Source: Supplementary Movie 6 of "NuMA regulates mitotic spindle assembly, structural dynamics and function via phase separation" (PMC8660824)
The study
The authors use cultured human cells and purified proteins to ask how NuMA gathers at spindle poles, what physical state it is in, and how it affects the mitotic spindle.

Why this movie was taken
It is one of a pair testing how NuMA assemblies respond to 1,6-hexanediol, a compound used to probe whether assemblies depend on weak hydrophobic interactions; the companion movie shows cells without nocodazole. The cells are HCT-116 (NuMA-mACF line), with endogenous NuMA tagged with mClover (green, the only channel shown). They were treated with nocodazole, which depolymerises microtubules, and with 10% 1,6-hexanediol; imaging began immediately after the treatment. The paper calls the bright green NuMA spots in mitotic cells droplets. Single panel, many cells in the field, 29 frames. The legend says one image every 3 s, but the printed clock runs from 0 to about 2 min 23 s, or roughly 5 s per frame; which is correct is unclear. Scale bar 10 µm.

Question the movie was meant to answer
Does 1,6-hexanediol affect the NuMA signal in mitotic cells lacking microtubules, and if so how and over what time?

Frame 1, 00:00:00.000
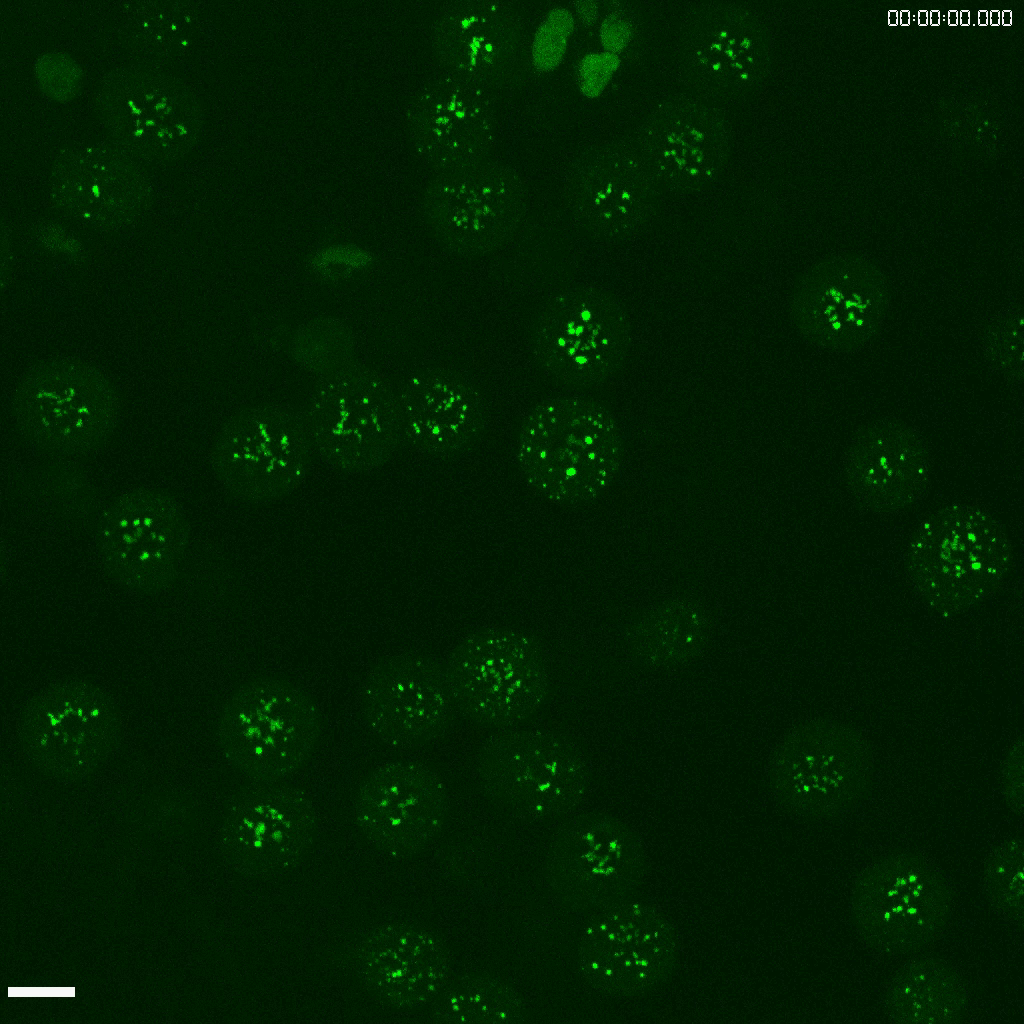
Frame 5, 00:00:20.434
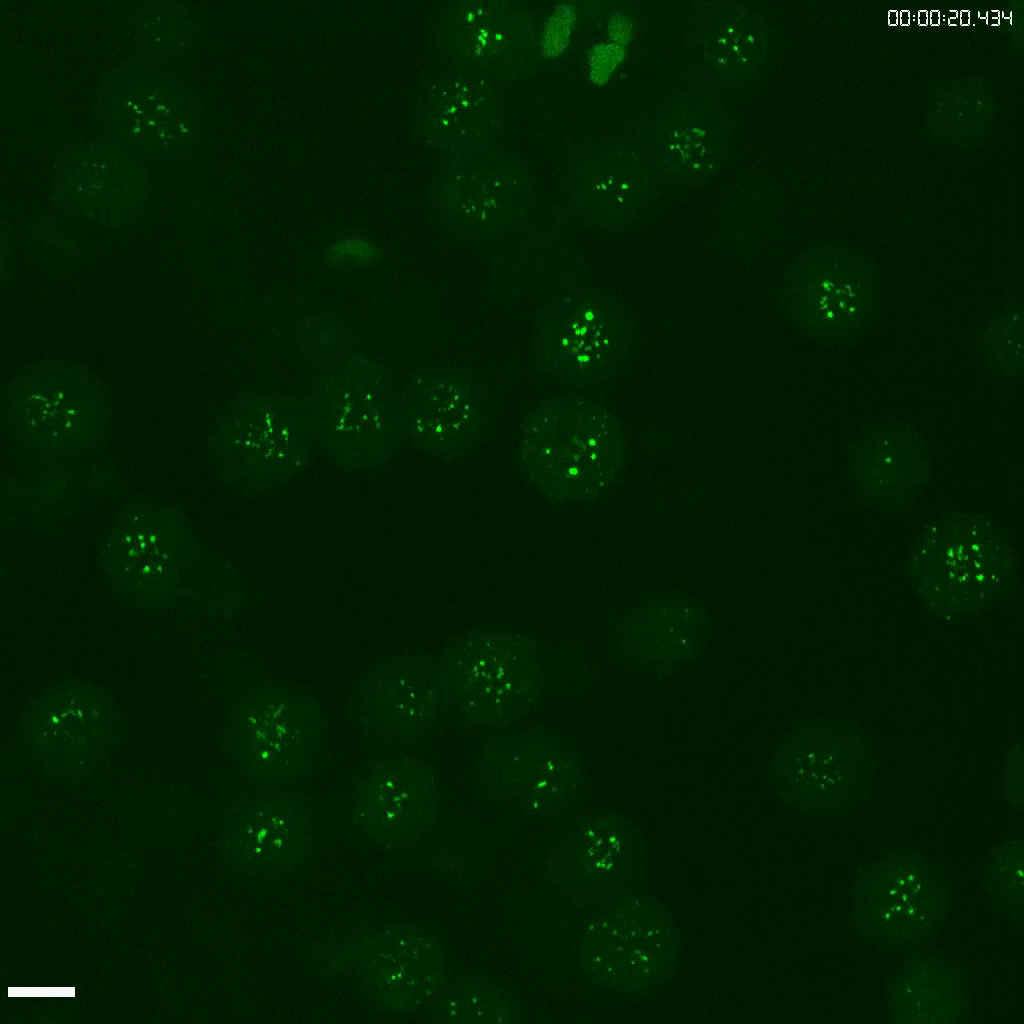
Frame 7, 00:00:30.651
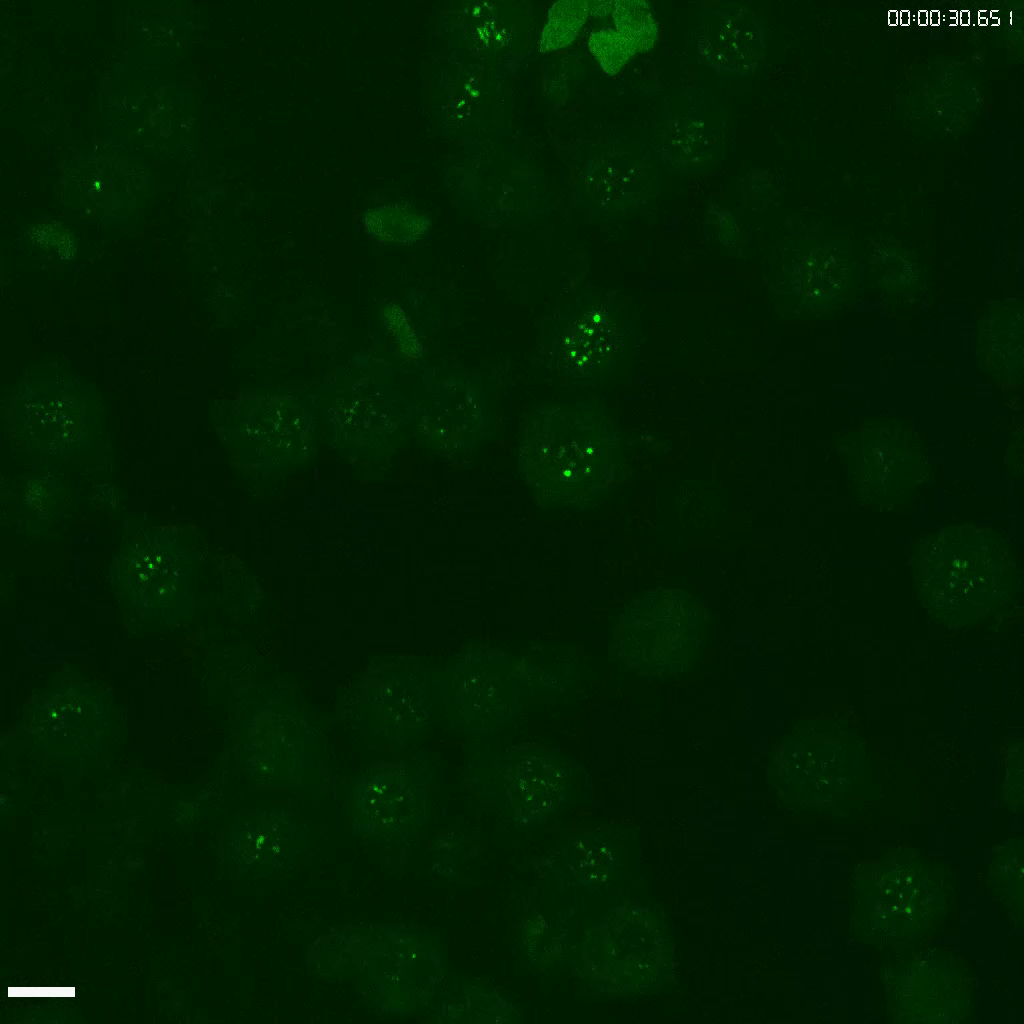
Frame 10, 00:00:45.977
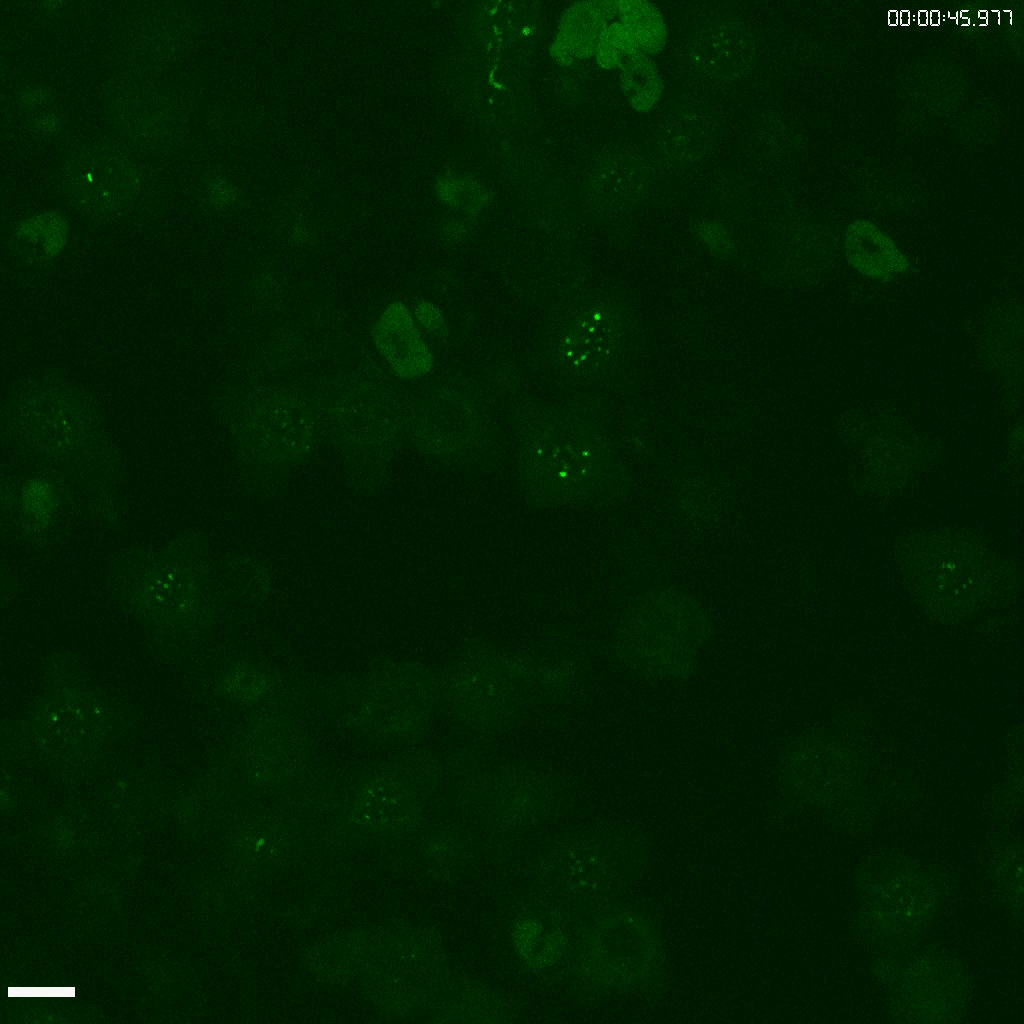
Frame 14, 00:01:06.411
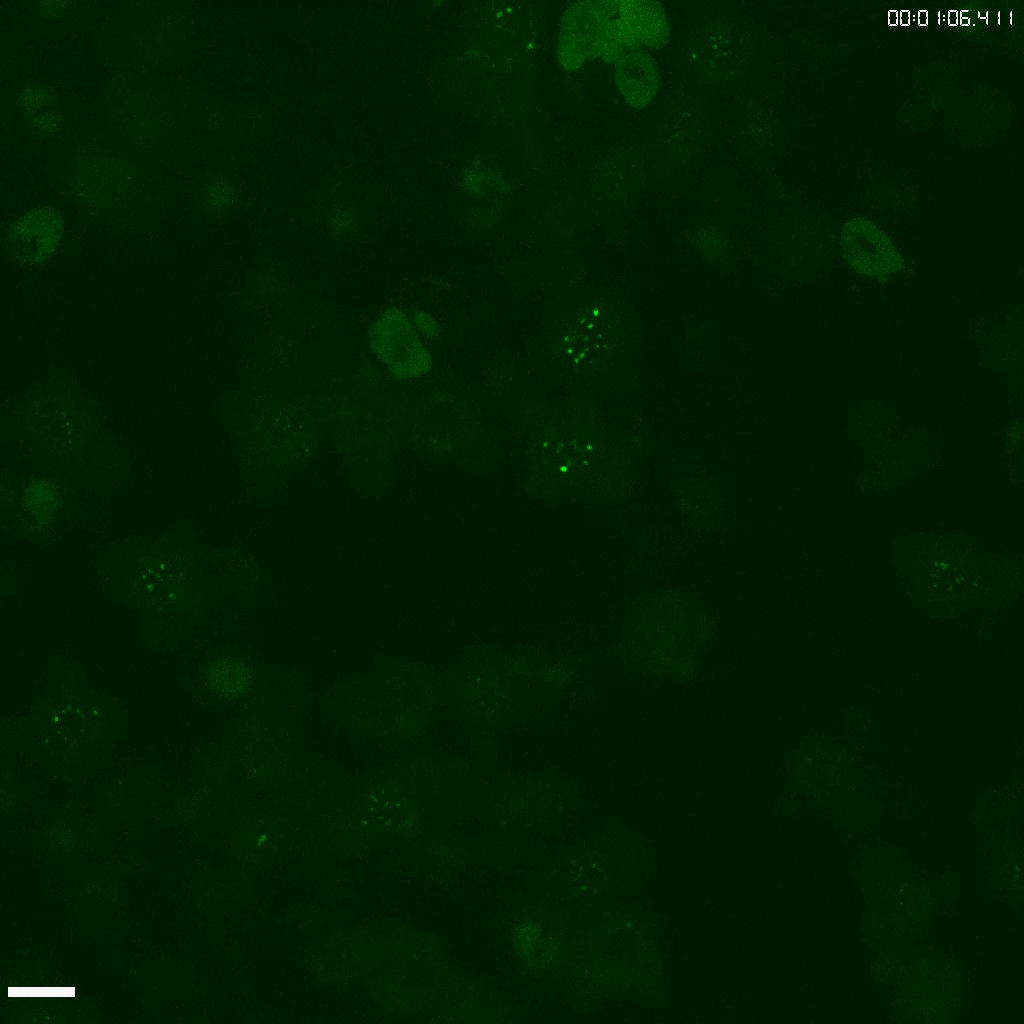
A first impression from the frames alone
Near-synchronous loss of the whole peripheral population in one cell. Many peripheral specks are still visible at about 15 s, few at 20 s and almost none by 25 s, while large bodies in the same cell stay sharp and the smooth cytoplasm looks brighter. A near-simultaneous collapse suggests a threshold, as expected if hexanediol raises the saturation concentration past a critical value. Inference: the peripheral specks may form one class with a lower dissolution threshold. A focal change could remove many specks at once, but sharp large bodies and brighter cytoplasm argue that focus is not the only cause.

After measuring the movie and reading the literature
Small NuMA specks near cell edge fade first
In one movie of dividing cells exposed to 1,6-hexanediol, small NuMA spots near the cell edge faded before the central ones in 14 of 16 measurable cells, partly because they are small, which does not show a special class of spot or a critical dose.

Three things cannot be tested here: whether specks dissolve or leave the single focal plane, whether a dose threshold exists, and whether a second recording repeats the result. No z-stack, dose series or second nocodazole-plus-hexanediol movie was available.

Nocodazole-arrested cells carry NuMA as large central bodies and small specks towards the edge. The first reader saw one cell lose its peripheral specks almost at once and suggested a threshold. The loss is real: 20 bright peripheral specks at frame 4, 7 at frame 5, none at frame 6; central ones go 16, 7, 5. It is graded, since specks first dim to about 17%, and it is not peculiar to that cell. Peripheral signal halves before central in 14 of 16 measurable cells, with two exceptions. The order survives stricter thresholds and compression-matched early frames, at worst 11 of 14.

Size accounts for part of this. Before the loss, how well an isolated speck is retained does not depend on its size. At frames 4-5 it does, at the periphery (rho 0.49) and in the centre (0.68), and within the periphery in 7 of 8 cells. The focal cell is the exception (rho -0.04, seven specks), so the uniform fade the reader saw there stands. A looser analysis of all specks gave little size effect.

Something is left over. Among specks matched for intensity, peripheral ones keep less, in 22 of 35 pairs (0.28 against 0.42, p=0.028). A second class would give this, but so would focus: a wobble before the loss made a similar gap (p=0.06), and at frames 4-5 nuclei enter the plane and cells spread. Lost spot signal is not recovered in the plane, and the brighter cytoplasm is one grey level.

The best reading, at about 65%, is that bodies shrink across the field and the smallest vanish first. A rise in saturation concentration fits but is not shown. Without hexanediol, outer specks persisted for about 15 minutes in the one cell filmed. In the companion movie three measured regions of poles drop together, which fits shared drug arrival.

The paper reports loss within 60 s and shows two time points; Supplementary Fig. 8 covers spindles only. By eye its '60 s' crop matches about 36 s on the movie clock. Smaller bodies dissolving while larger ones survive is already printed for rotavirus viroplasms.

Verdict: a confirmed observation of a known kind; threshold and separate class are not established.

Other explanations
1. Focal shift or cell flattening as main cause, about 18%. For: nuclei enter the plane and cells spread from frame 5; lost signal not recovered in plane; the frame 1-2 wobble produced a similar position gap. Against: that wobble produced no size dependence and left isolated peripheral specks at 0.72-0.93 retained, versus 0.15-0.43 at frames 4-5; small central specks also fade; large bodies stay and shrink. 
2. Distinct, more sensitive peripheral class, about 12%. For: matched pairs lower in 22 of 35 (p=0.028); matched-brightness difference (p=0.00016). Against: no gap at frames 3-4; possible focus origin; 7 of 8 cells show size dependence within the periphery. The near-uniform fade in the focal cell is mildly in its favour. 
3. Compression as main cause, about 2%: order survives matched degradation. 
4. Swelling or membrane damage as sole cause, about 3%: cell area 10.3k to 12.1k px over frames 4-7, also explicable by flattening; untested. 
5. Bleaching: not the cause; onset is abrupt, and frames 5-8 nuclei brighten.

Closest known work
Nearest: PMC8561643 (passages opened). Late rotavirus viroplasms: 4% hexanediol dissolves a fraction of smaller bodies while larger ones stay, read as maturation. Same: small go, large stay, same compound. Left as new: NuMA in mitotic cells, size dependence appearing within 5 s frames, and edge-before-centre order in 14 of 16 cells of one movie. PMC8660824 (source, passages opened): same cells, loss within 60 s, no size or position analysis. PMC8369800 (passages opened): time-dependent dissolution and re-aggregation; no size order in passages read. PMC9655878 (passages opened): MxA bodies disperse within 1-2 min of hexanediol or hypotonic medium, and with saponin. PMC12084347 and PMC7898662 seen only as search results. Eight searches; none returned size-ordered loss of NuMA bodies.

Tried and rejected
Linking all specks gave a weak size effect (rho 0.15), a position effect (rho -0.20; within-cell slope -0.81) and no size effect in regression (-0.11 +/- 0.10). It was set aside because crowded specks can be mis-linked, but it goes against the size reading. Isolated specks with a displaced-match null (8% periphery, 24% centre at frames 4-5) gave the size effect. A supposed empty region touched a cell and was not used for false counts. In-plane conservation failed. Exact loss times per speck are not resolvable at 5 s. Peripheral survival at frame 5 varied from 0 to 0.80 between cells and half-loss from frame 3.59 to 4.84, so cells are not perfectly in step.

